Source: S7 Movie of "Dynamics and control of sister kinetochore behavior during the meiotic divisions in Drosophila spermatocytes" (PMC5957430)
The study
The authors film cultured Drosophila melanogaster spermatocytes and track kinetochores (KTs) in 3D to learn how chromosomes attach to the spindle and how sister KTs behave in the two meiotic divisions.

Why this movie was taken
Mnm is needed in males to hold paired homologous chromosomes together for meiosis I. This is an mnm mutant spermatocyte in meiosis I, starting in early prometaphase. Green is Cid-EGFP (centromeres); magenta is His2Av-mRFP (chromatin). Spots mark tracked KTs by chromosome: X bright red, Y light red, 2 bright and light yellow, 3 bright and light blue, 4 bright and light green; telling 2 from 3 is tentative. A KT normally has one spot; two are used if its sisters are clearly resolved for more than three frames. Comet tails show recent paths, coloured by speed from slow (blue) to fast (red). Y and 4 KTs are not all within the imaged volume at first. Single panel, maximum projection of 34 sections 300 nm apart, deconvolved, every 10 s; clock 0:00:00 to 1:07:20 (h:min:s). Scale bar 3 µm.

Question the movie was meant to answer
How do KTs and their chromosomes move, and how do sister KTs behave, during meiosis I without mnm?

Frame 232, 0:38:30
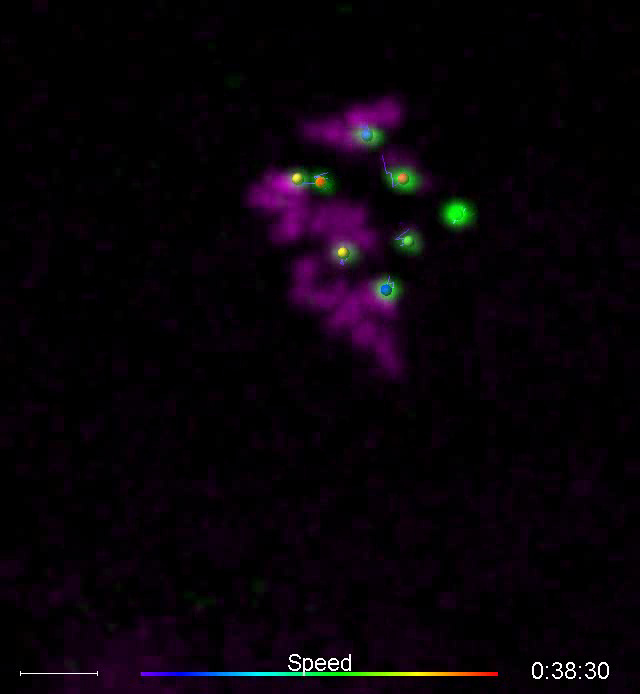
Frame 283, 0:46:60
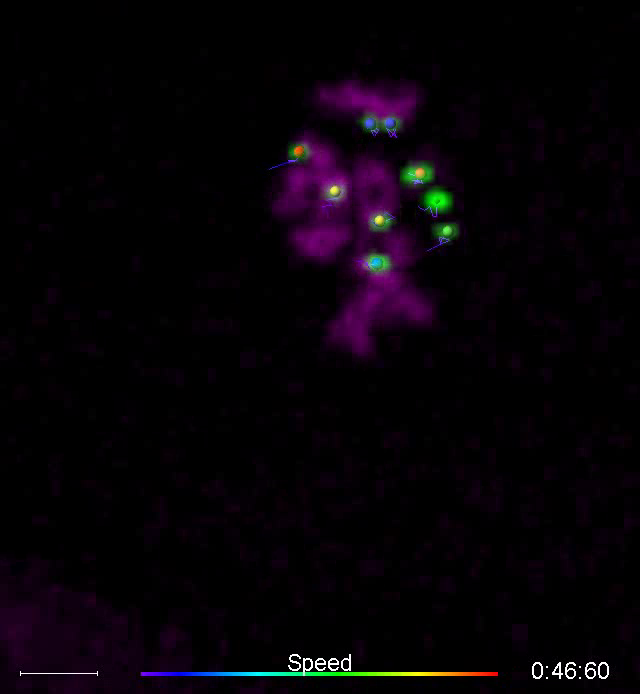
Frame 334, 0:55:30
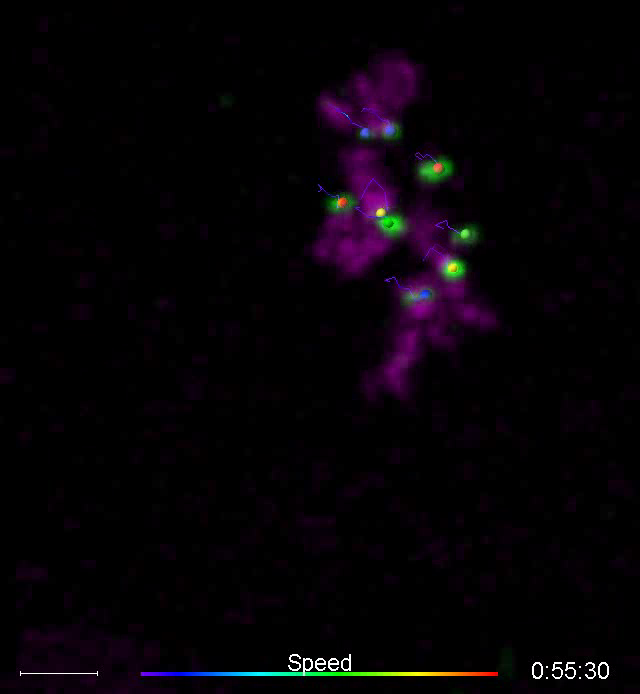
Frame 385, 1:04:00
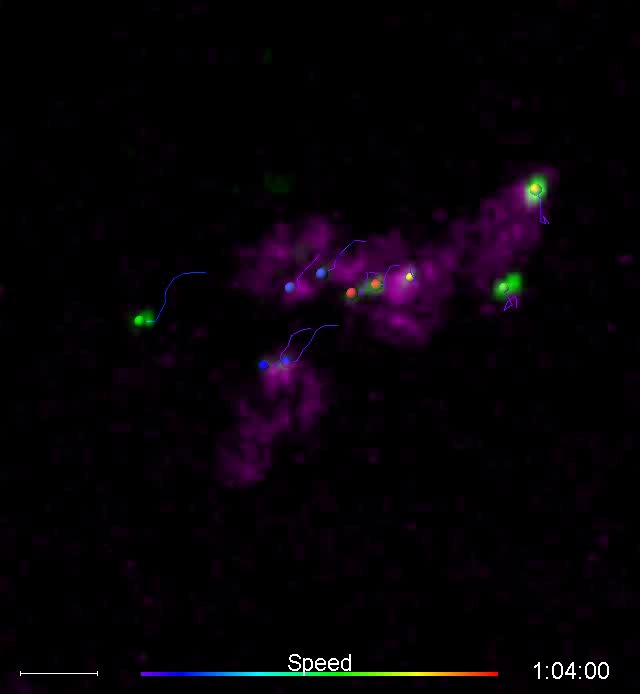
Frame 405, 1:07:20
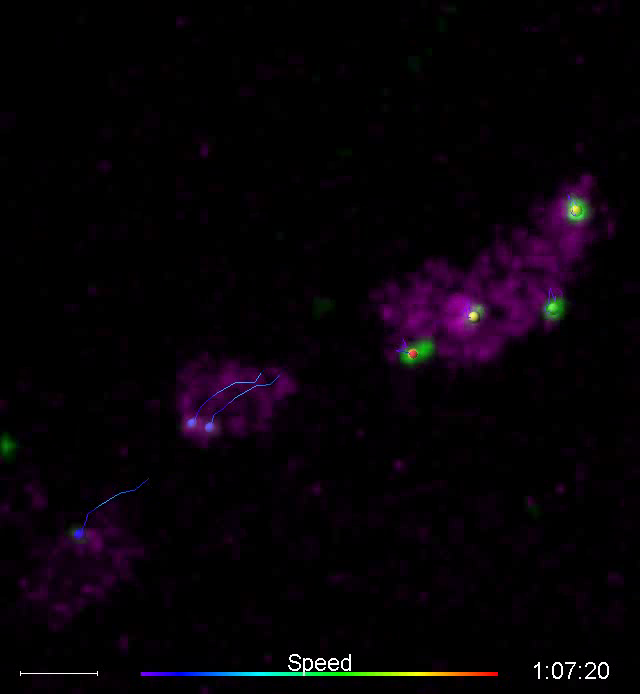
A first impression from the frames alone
Several sister pairs resolve almost together just before anaphase, rather than one by one as tension builds. Seen: upper chromosome 3 is the only resolved pair for about 13 min. Then Y, one chromosome 2 and lower chromosome 3 all gain two tracked spots by about 0:58:20, within minutes of the first departures at about 1:00. Known: separase and loss of arm cohesion act cell-wide at anaphase I. Inference: these late splits may report a cell-wide loosening of sister units shortly before or at anaphase commitment, unlike the early chromosome 3 split, which more likely reports bi-orientation. The notes treat all four as one process.

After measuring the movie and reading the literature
Sister centromeres pull apart together leaving meiosis I
In one fly sperm-forming cell whose chromosomes lack partners, three of eight centromeres resolve into two sisters within 40 seconds and a fourth, already resolved, starts widening at the same time, a release on leaving meiosis I that the authors already report and plot.

First the limits: this is one mnm cell. No movie of an APC/C-blocked mnm cell, and no sensor of force, cohesin or separase, is available, so cause cannot be tested here.

In normal meiosis I two sister kinetochores act as one. In mnm mutants homologs are unpaired, and univalents caught between both poles have their sisters pulled apart, so they show when the linkage yields.

The observation holds. Four of eight univalents resolve. Upper chromosome 3 has a second focus from frame 252 and two spots from 265. Y, lower chromosome 3 and one chromosome 2 gain two spots at frames 347, 350 and 351. As spots are hand-assigned, I measured the pair already resolved: its spacing is about 0.6-1.1 um for 13 min, then breaks upward at frame 345 (bootstrap 342-346) and reaches 2.4 um. The other three widen over the same minutes.

Three measurements count against a clean abrupt step. Y and lower chromosome 3 foci lengthen slowly for some 17 min beforehand while 4b does not. Their lengths do not jump at 345. In tef, one univalent shows intermittent double spots before X and Y part at about frame 306, though steady splitting of both starts with it. The other four univalents here show nothing, so 'cell-wide' is inference.

The timing label is also doubtful. Chromatin loosens at about frames 338-350. The paper takes decondensation as telophase onset and assumes anaphase began 10 min earlier. The late splits are then telophase events, and the early one is only minutes ahead of the inferred anaphase onset. The reader's early/late contrast is not secure.

The paper already contains this. The abstract says separation waits for the metaphase-anaphase transition and needs Fzy/Cdc20. The text says further univalents split at telophase onset, and Fig 7B plots one early and two joint late separations, with the first widening again. Its APC/C test: no splitting within 50 min in 21 fzy-depleted mnm cells, against 17 of 17 class I univalents in 9 cells. S8 and S9 Figs, opened, show no univalents. The authors favour loss of conjunction over force and doubt separase; the earlier separase study fits, but concerns meiosis II.

I commit, at about 65%, to an exit-linked loosening shared by the four univalents that resolve. Telophase decondensation may drive the late group; force and gradual stretching remain open. What is left as new is a 40 s spacing in one cell. Interest is low.

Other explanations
1. Rising spindle pull rather than weaker linkage: not excluded, 35%. X-4b spread goes from 4.7 um (frame 343) to 5.7 (352), within or just above its earlier range (4.5-5.4), so uninformative (the X track is doubtful late). Authors consider force less likely.
2. Telophase decondensation removing tethers as the trigger of the late group: fits the order; suggested by the authors. About 50% for the late group; compatible with the best explanation as its second step.
3. Gradual stretching crossing the resolution limit: supported by slow elongation and no jump at 345; does not explain the sharp break on the resolved pair. 25% as main cause of the near-simultaneous doublings.
4. Separase acting on centromeric cohesin: under 15%. The earlier study finds M II bi-orientation after separase depletion in mnm mutants, which is not a direct test of M I splitting.
5. Annotation artefact: under 5% alone.

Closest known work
PMC5957430 (opened, the source; nearest): same genotype, phenomenon, timing and APC/C test. Left over: only the 40 s spacing between univalents and the coincident break of a resolved pair, in one cell. PMC4847790 (opened, keyword passages): separase depletion in fly males; mnm univalents bi-orient in M II; no timing of M I splitting. Search abstracts only: PMC8629431 (mouse oocytes; separase at M I needed for co- to bi-orientation), PMC6581285 (fly oocytes, sister centromere fusion), PMC7529252 (UNO cleavage by separase).

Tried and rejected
Shape tracking of 2b and 4a (jumped to neighbours). Chromatin area as a decondensation marker (no trend); granularity rises only slightly and gradually. X-4b spread as a force proxy (uninformative). tef as a clean timing control (early double spots, a check, weaken it; my first reading by eye in a check missed them). S9 as an APC/C control. Identity of Fig 5A's cell with S7 not established and not used.

